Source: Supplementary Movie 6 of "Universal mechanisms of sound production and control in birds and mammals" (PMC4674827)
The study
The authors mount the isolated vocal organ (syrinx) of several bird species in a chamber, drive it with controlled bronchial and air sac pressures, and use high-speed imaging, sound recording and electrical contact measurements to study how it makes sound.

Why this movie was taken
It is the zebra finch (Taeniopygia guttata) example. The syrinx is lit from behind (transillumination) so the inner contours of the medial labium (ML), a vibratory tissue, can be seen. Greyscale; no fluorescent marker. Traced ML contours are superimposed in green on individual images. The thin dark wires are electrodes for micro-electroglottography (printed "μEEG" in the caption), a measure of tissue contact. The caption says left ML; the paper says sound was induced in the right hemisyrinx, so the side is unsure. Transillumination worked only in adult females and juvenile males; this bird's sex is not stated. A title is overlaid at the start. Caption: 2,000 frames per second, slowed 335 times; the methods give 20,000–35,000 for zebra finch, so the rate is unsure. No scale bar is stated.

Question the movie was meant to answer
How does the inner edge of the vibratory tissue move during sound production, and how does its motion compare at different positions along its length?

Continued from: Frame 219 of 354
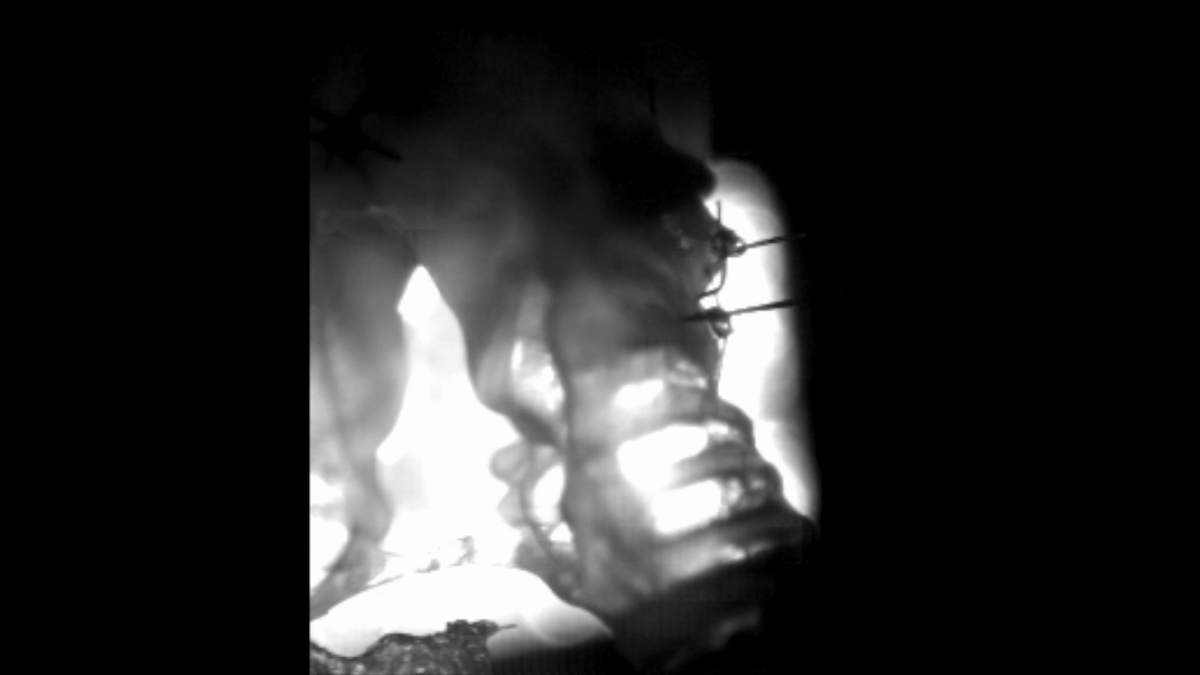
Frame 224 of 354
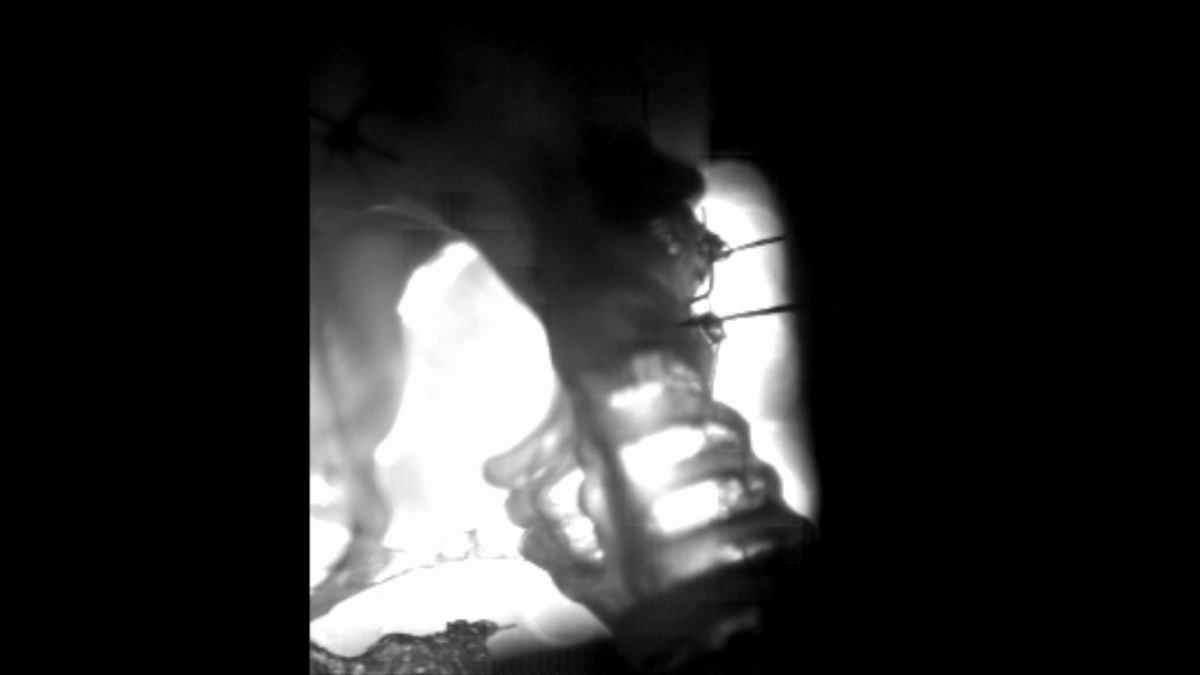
The medial wall completes its closing stroke from the mid-level upward, so the wave toward the trachea shows in this closure too. The kink drives laterally until the translucent airway above it shrinks to a spot and vanishes. Only then does the thick upper wall, probably the ML, catch up: its straight slope bulges and the apex of the interbronchial gap rises and broadens last, all within about a tenth of a cycle.

Below the kink, the lateral border bows outward as the airway narrows, while the folded lobes stay crumpled and edge slightly medially. This could be air damming up behind the narrowing and stretching the thin bronchial wall, the pressure that would power the next opening; direct pressing by the ML is the alternative. The electrode-bearing flank again tilts inward in step with the closure, so the lateral side is a moving part of the system rather than a fixed frame. Without the μEEG trace, full contact remains unproven.

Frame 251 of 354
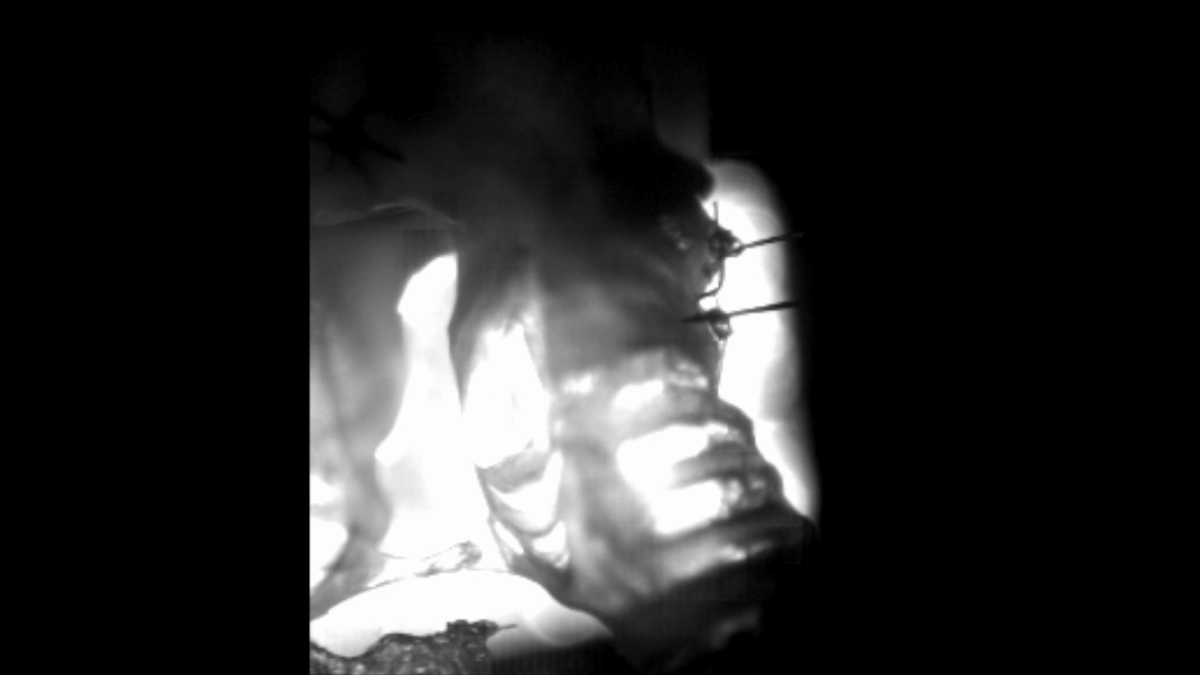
The medial wall reopens for the third time in the same order, again from its bronchial end toward the trachea, so the phase lag persists from cycle to cycle. The dark band beside the half-rings retreats medially first. A small lobe then turns toward the interbronchial gap while the upper wall, probably the ML, is still bowed laterally. The upper wall then swings back within about a tenth of a cycle, and the translucent airway splits open along its length. Opening slows as the lower membrane unfolds, while the gap's apex goes on narrowing, as expected if bronchial pressure drives the release and stretched tissue increasingly resists it.

The band leaves together with the medial wall. It could be a fold of that wall, or lateral tissue relaxing as air dammed behind the closure escapes; the timing fits both. The electrode-bearing flank moves slowly outward through the whole opening, in contrast to its quick inward tilt at closure, so the lateral side is coupled to the vibration. Loss of contact still needs the μEEG trace.

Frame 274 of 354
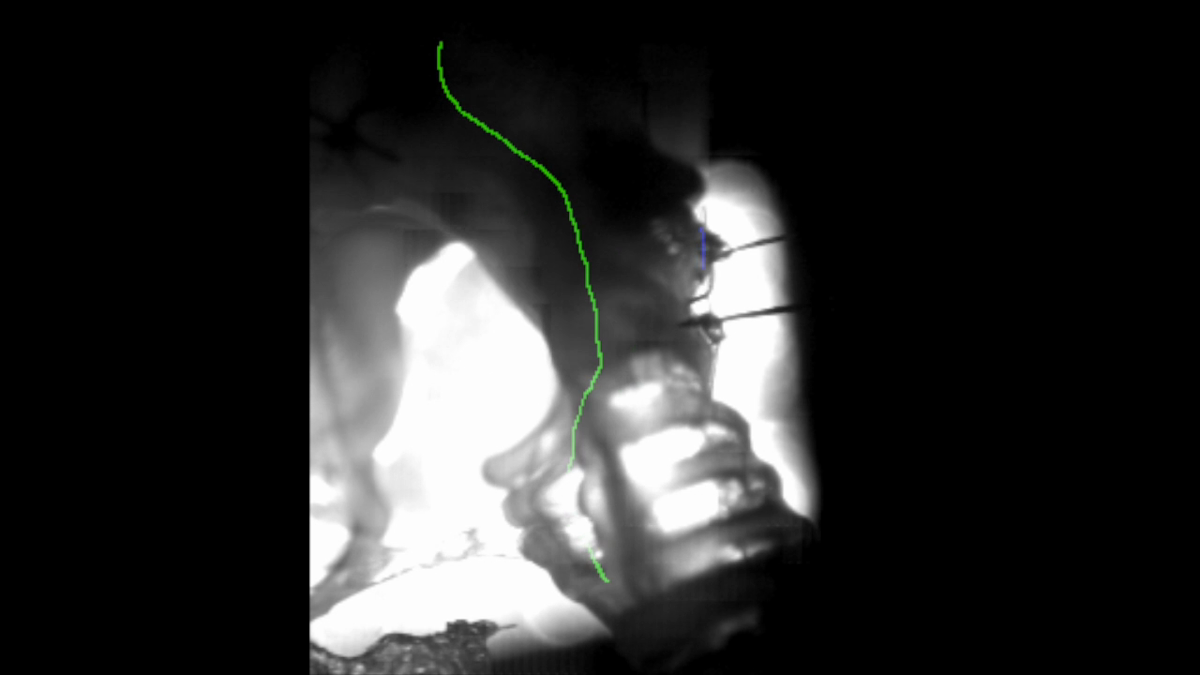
The movie now starts its recording over with the authors' ML contour added, so the snap shut seen here is the first closure again (frames 116–128), not a new cycle. The two passes are cross-faded during most of this interval, doubling some outlines. The new evidence is the contour, which shows how ML motion varies along its length. The ML runs well past the apex of the interbronchial gap toward the trachea, inside dark tissue where I could not follow it. Early on, its tracheal part still bulges slightly laterally while the bronchial part is open; that bulge then flattens almost straight, so opening does reach the tracheal end last.

The low kink leads the closure by about a tenth of a cycle, and the thick stretch above it then moves almost together. On the way, the contour is briefly S-shaped: the tracheal part and the kink are displaced laterally while the stretch between them lags. Either the ML bends in a higher-order shape, or two waves overlap, or the trace is uncertain in dark tissue.

Below the kink, the contour runs medial to the dark band beside the half-rings, which favours lateral tissue bowing outward over the ML's own edge. The top of the contour barely moves, suggesting anchorage. The electrode-bearing flank's inward tilt is shown again, but contact is not.

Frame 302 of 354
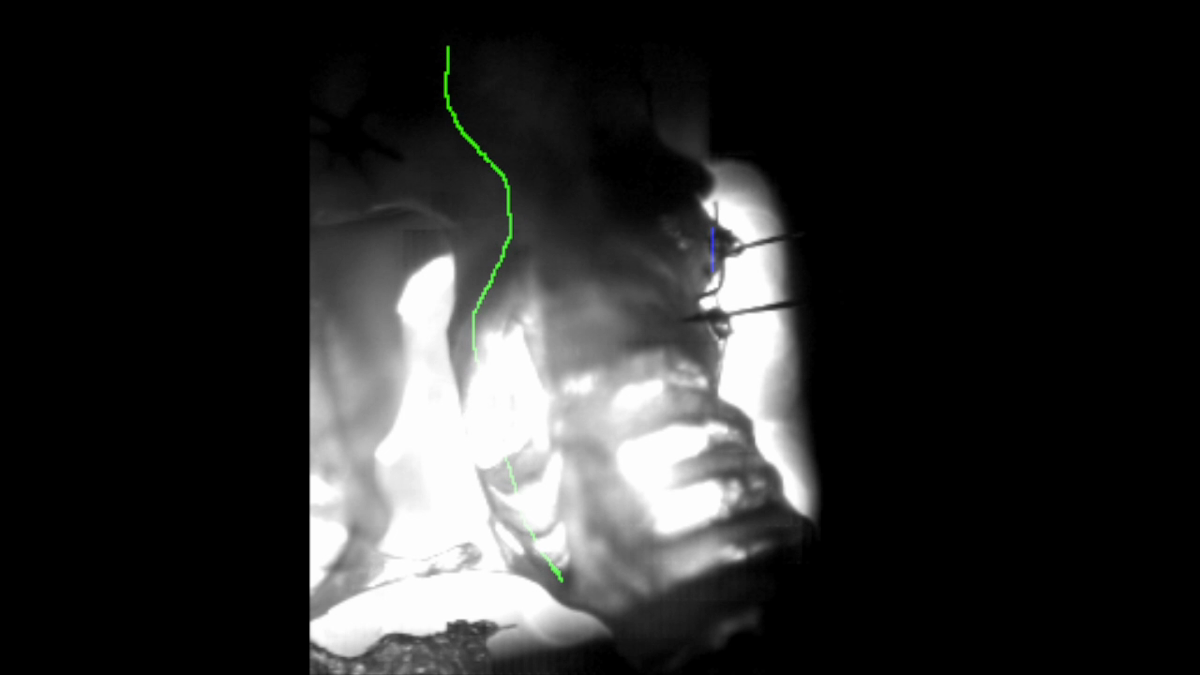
The ML sends its closing bulge up toward the trachea and then reopens behind it, so the wave inferred from the untraced view of this same opening (frames 133–143) now shows along the traced edge. The most lateral point starts near the lower electrode and within about a tenth of a cycle lies at the upper one, while the bronchial part already retreats medially. The translucent window then splits open and the lower membrane unfolds, yet the tracheal bulge remains, shrinking last. The lag I put at a tenth of a cycle therefore covered only the visible wall; from just below the lower electrode to above the upper one, the opening takes over a quarter of a cycle to pass.

This leaves the airway wide upstream and probably narrow downstream, the converging shape that would let bronchial pressure feed energy into the opening tissue. The trace breaks near electrode level at mid-interval, perhaps because the ML meets the opposite labium, though dark tissue could simply hide it.

The electrode-bearing flank shifts steadily outward during opening, so the lateral side probably yields too, pushed by pressure or released from contact.

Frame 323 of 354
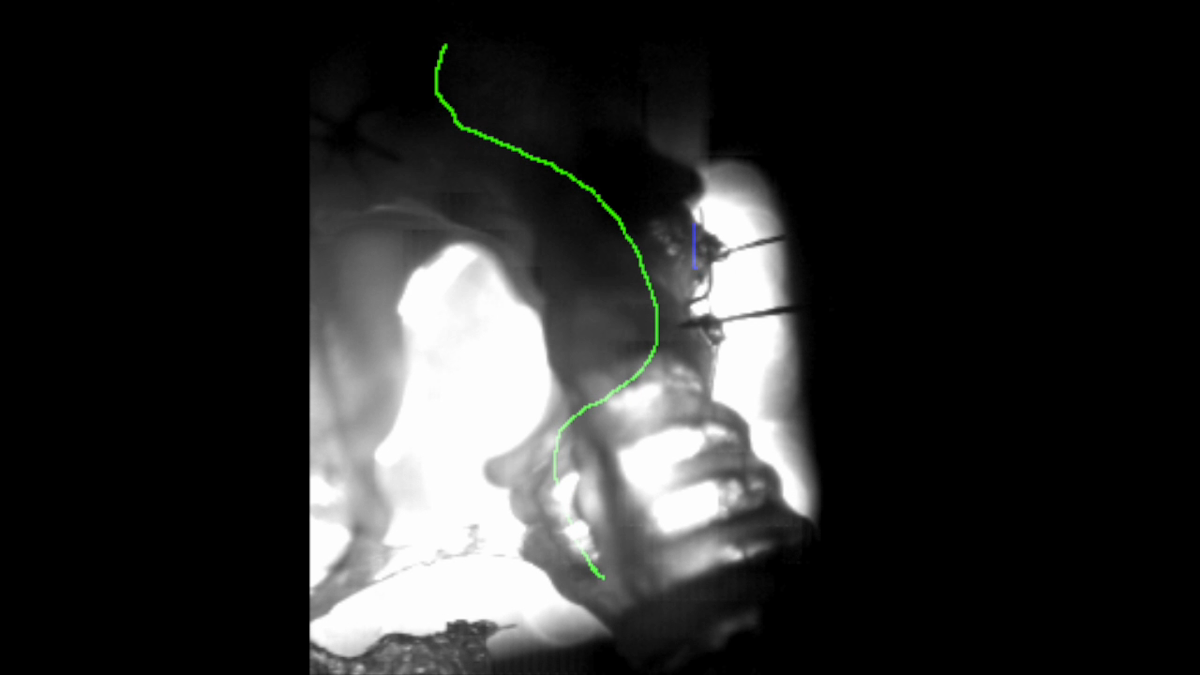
The ML finishes opening, hesitates, then throws nearly its whole middle stretch laterally within about a fifth of a cycle. Its bronchial part again moves first, crumpling the lower membrane, and the displacement then spreads toward the trachea over roughly a tenth of a cycle, ending in a single broad bulge that reaches toward the electrodes. The contour is S-shaped again on the way, but here the tracheal bulge is mostly left over from the opening and does not move ahead of the waist below it. A tracheal lead is therefore not a constant feature of closing. The two ends move far less, suggesting anchorage that leaves the middle with the largest amplitude.

The tracheal bulge shrinks during opening but is still there when the next closure begins, whereas it had almost flattened before the previous closure. It is therefore probably not resting curvature but an opening that had not finished at the tracheal end.

The short second trace on the electrode-bearing flank drifts slightly outward, then swings medially as the ML approaches, by about an eighth of the ML's own excursion, so the two sides converge. Falling airway pressure could draw both together, or tissue links could pull the flank in. This inward motion argues against the ML simply pushing the flank outward, but does not prove contact.

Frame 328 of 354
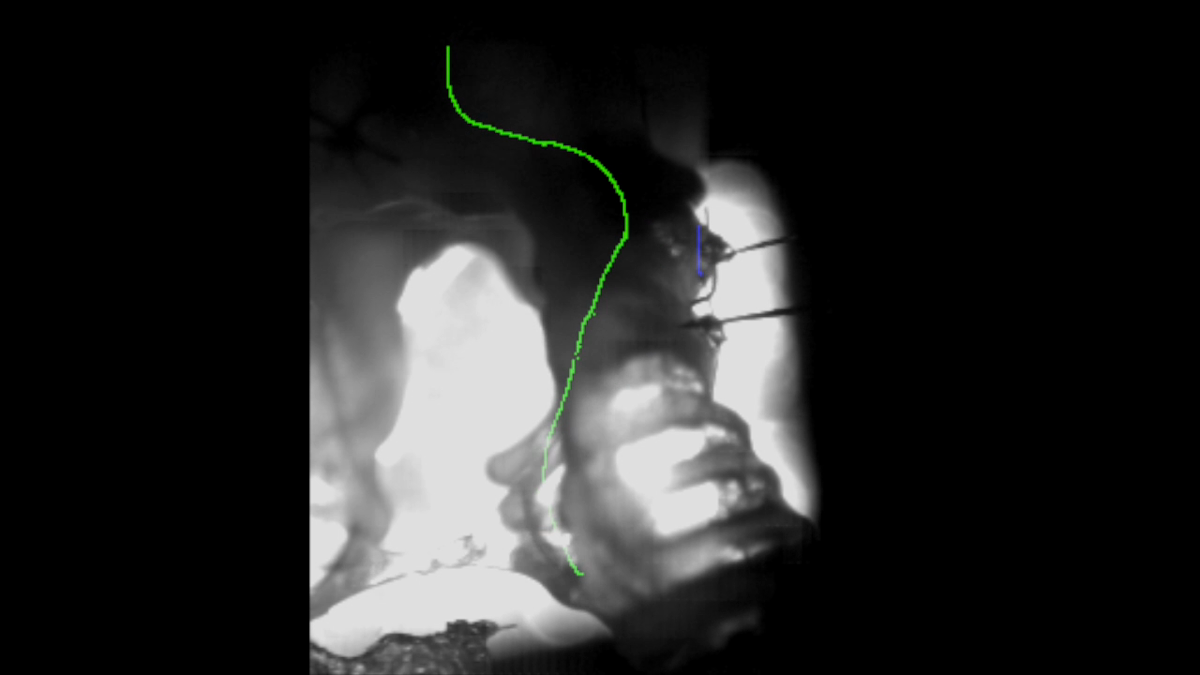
The ML passes its closing bulge up toward the trachea while its bronchial part already reopens, so neighbouring stretches of the same edge move in opposite directions. The bulge peaks near the lower electrode, then travels to the upper one in about a tenth of a cycle. Below it the edge swings back medially, the low kink straightens into a smooth slope, and the airway beside the half-rings clears (the overall dimming is the video fading out). Above it, tissue is still moving laterally, so the tracheal bulge is a delayed arrival of the wave, as it was in the opening covered at frame 302.

The bulge becomes shallower as it rises, probably because the ML stiffens or is anchored toward its tracheal end. Bronchial pressure probably pries open the lower edge while inertia and elastic coupling carry the upper part onward, leaving the airway wider upstream, which favours energy transfer from the flow. The electrode-bearing flank hardly moves, and contact remains unproven.

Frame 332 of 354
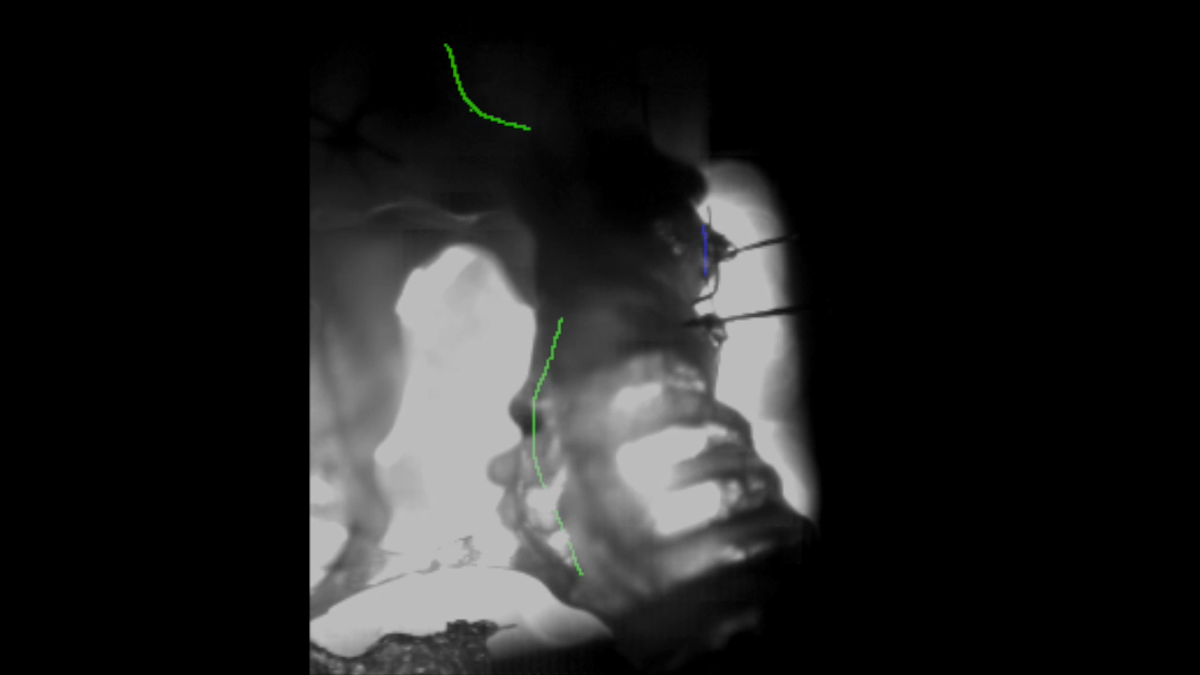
The ML is peeling open from its bronchial end again, and the free edge can no longer be traced at electrode level, where the closing bulge had just arrived. The lower edge swings medially, the slack wall buckles into a small lobe toward the interbronchial gap, and the airway beside the half-rings lightens. The wall nearer the gap's apex shifts less so far. Toward the trachea, the remaining contour shifts slightly laterally, so the wave is probably still arriving there.

A similar break occurred in the cycle covered at frame 302, which suggests a link to this phase. An ML pressed against the lateral labium would have no free edge to follow, so contact here, while the lower end is already opening, is plausible. Dark overlapping tissue remains an alternative that only μEEG could exclude.

The flank trace drifts slightly outward, as in earlier openings, consistent with a lateral side that yields to bronchial pressure or recoils after being drawn in.

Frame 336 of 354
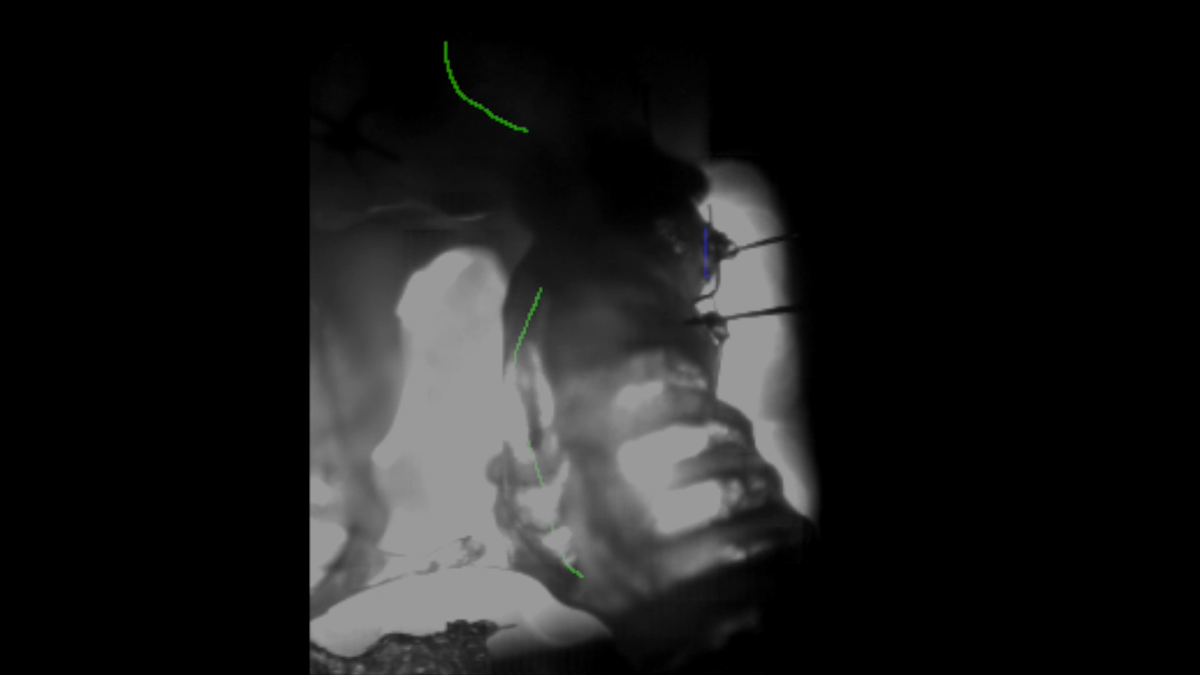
The ML's opening now travels up from its bronchial end: the small lobe of lower wall stays almost where it was, and the wall above swings steadily toward the interbronchial gap until it draws level and flattens the lobe out. The gap narrows toward its apex while a translucent slit opens beside the lobe and lengthens toward the trachea. The dark patch in the wall stretches into a thinner, paler strip, probably overlapping membrane sliding apart, while the lowest lobes stay folded and have yet to unroll. Bronchial pressure aided by recoil still seems the likeliest drive.

The tracheal part of the edge changes shape only slightly and keeps its lateral bulge, so the ends remain out of phase. The flank hardly moves.

The traced edge near the electrodes first shortens downward, though the wall there is already opening, then reappears higher up. Broken contact alone should expose more edge rather than less, so the contact explanation I offered at frame 332 is weaker, and poor visibility in dark tissue probably contributes.

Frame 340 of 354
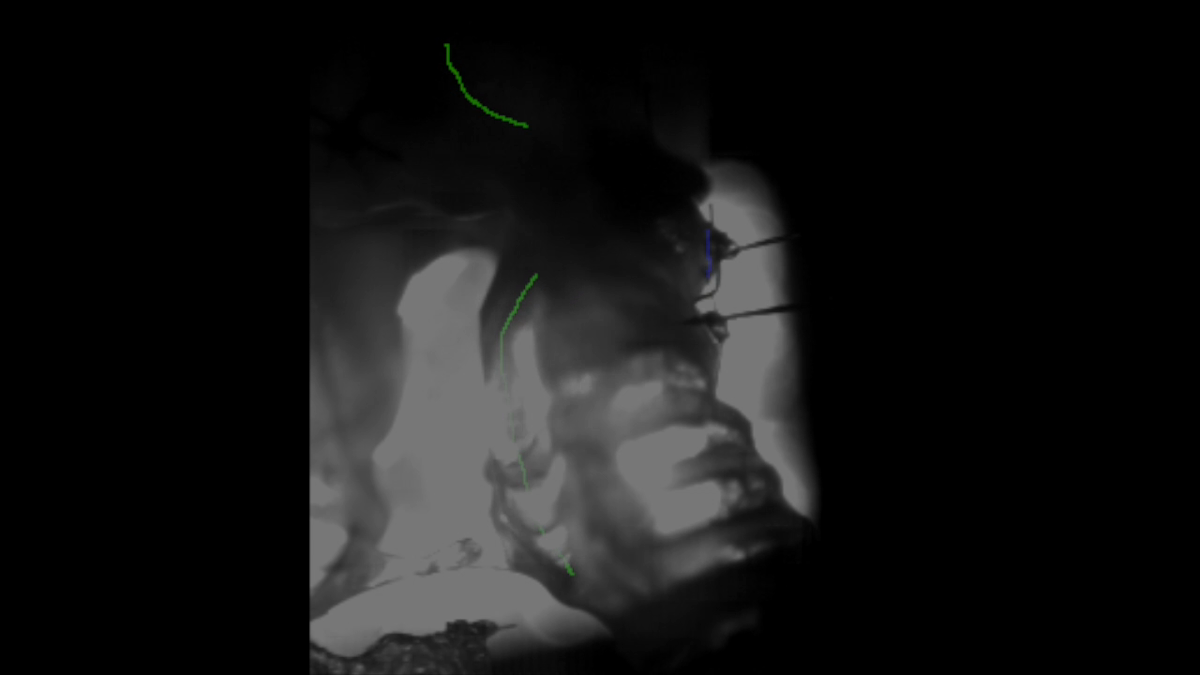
The ML's opening has spread into the thick wall beside the apex of the interbronchial gap. This upper wall swings medially through the whole interval, slowing slightly at the end. The airway's lateral border barely moves, so the translucent slit widens almost entirely by the medial wall's retreat. The dark strip inside it fades to a few faint patches, as overlapping membrane would if it slid apart.

The lowest lobes stay folded although the wall above has opened well past them. The bronchial-to-tracheal order therefore holds for the thicker wall but not the slack membrane, which probably unrolls only once the wall above draws it taut. That would leave little membrane tension resisting the release at first, letting bronchial pressure and recoil move the wall freely.

The tracheal edge keeps its bulge, with changes no larger than tracing jitter. The edge at electrode level is still untraced while the tissue just below opens; this could be lingering contact or simply opaque tissue.

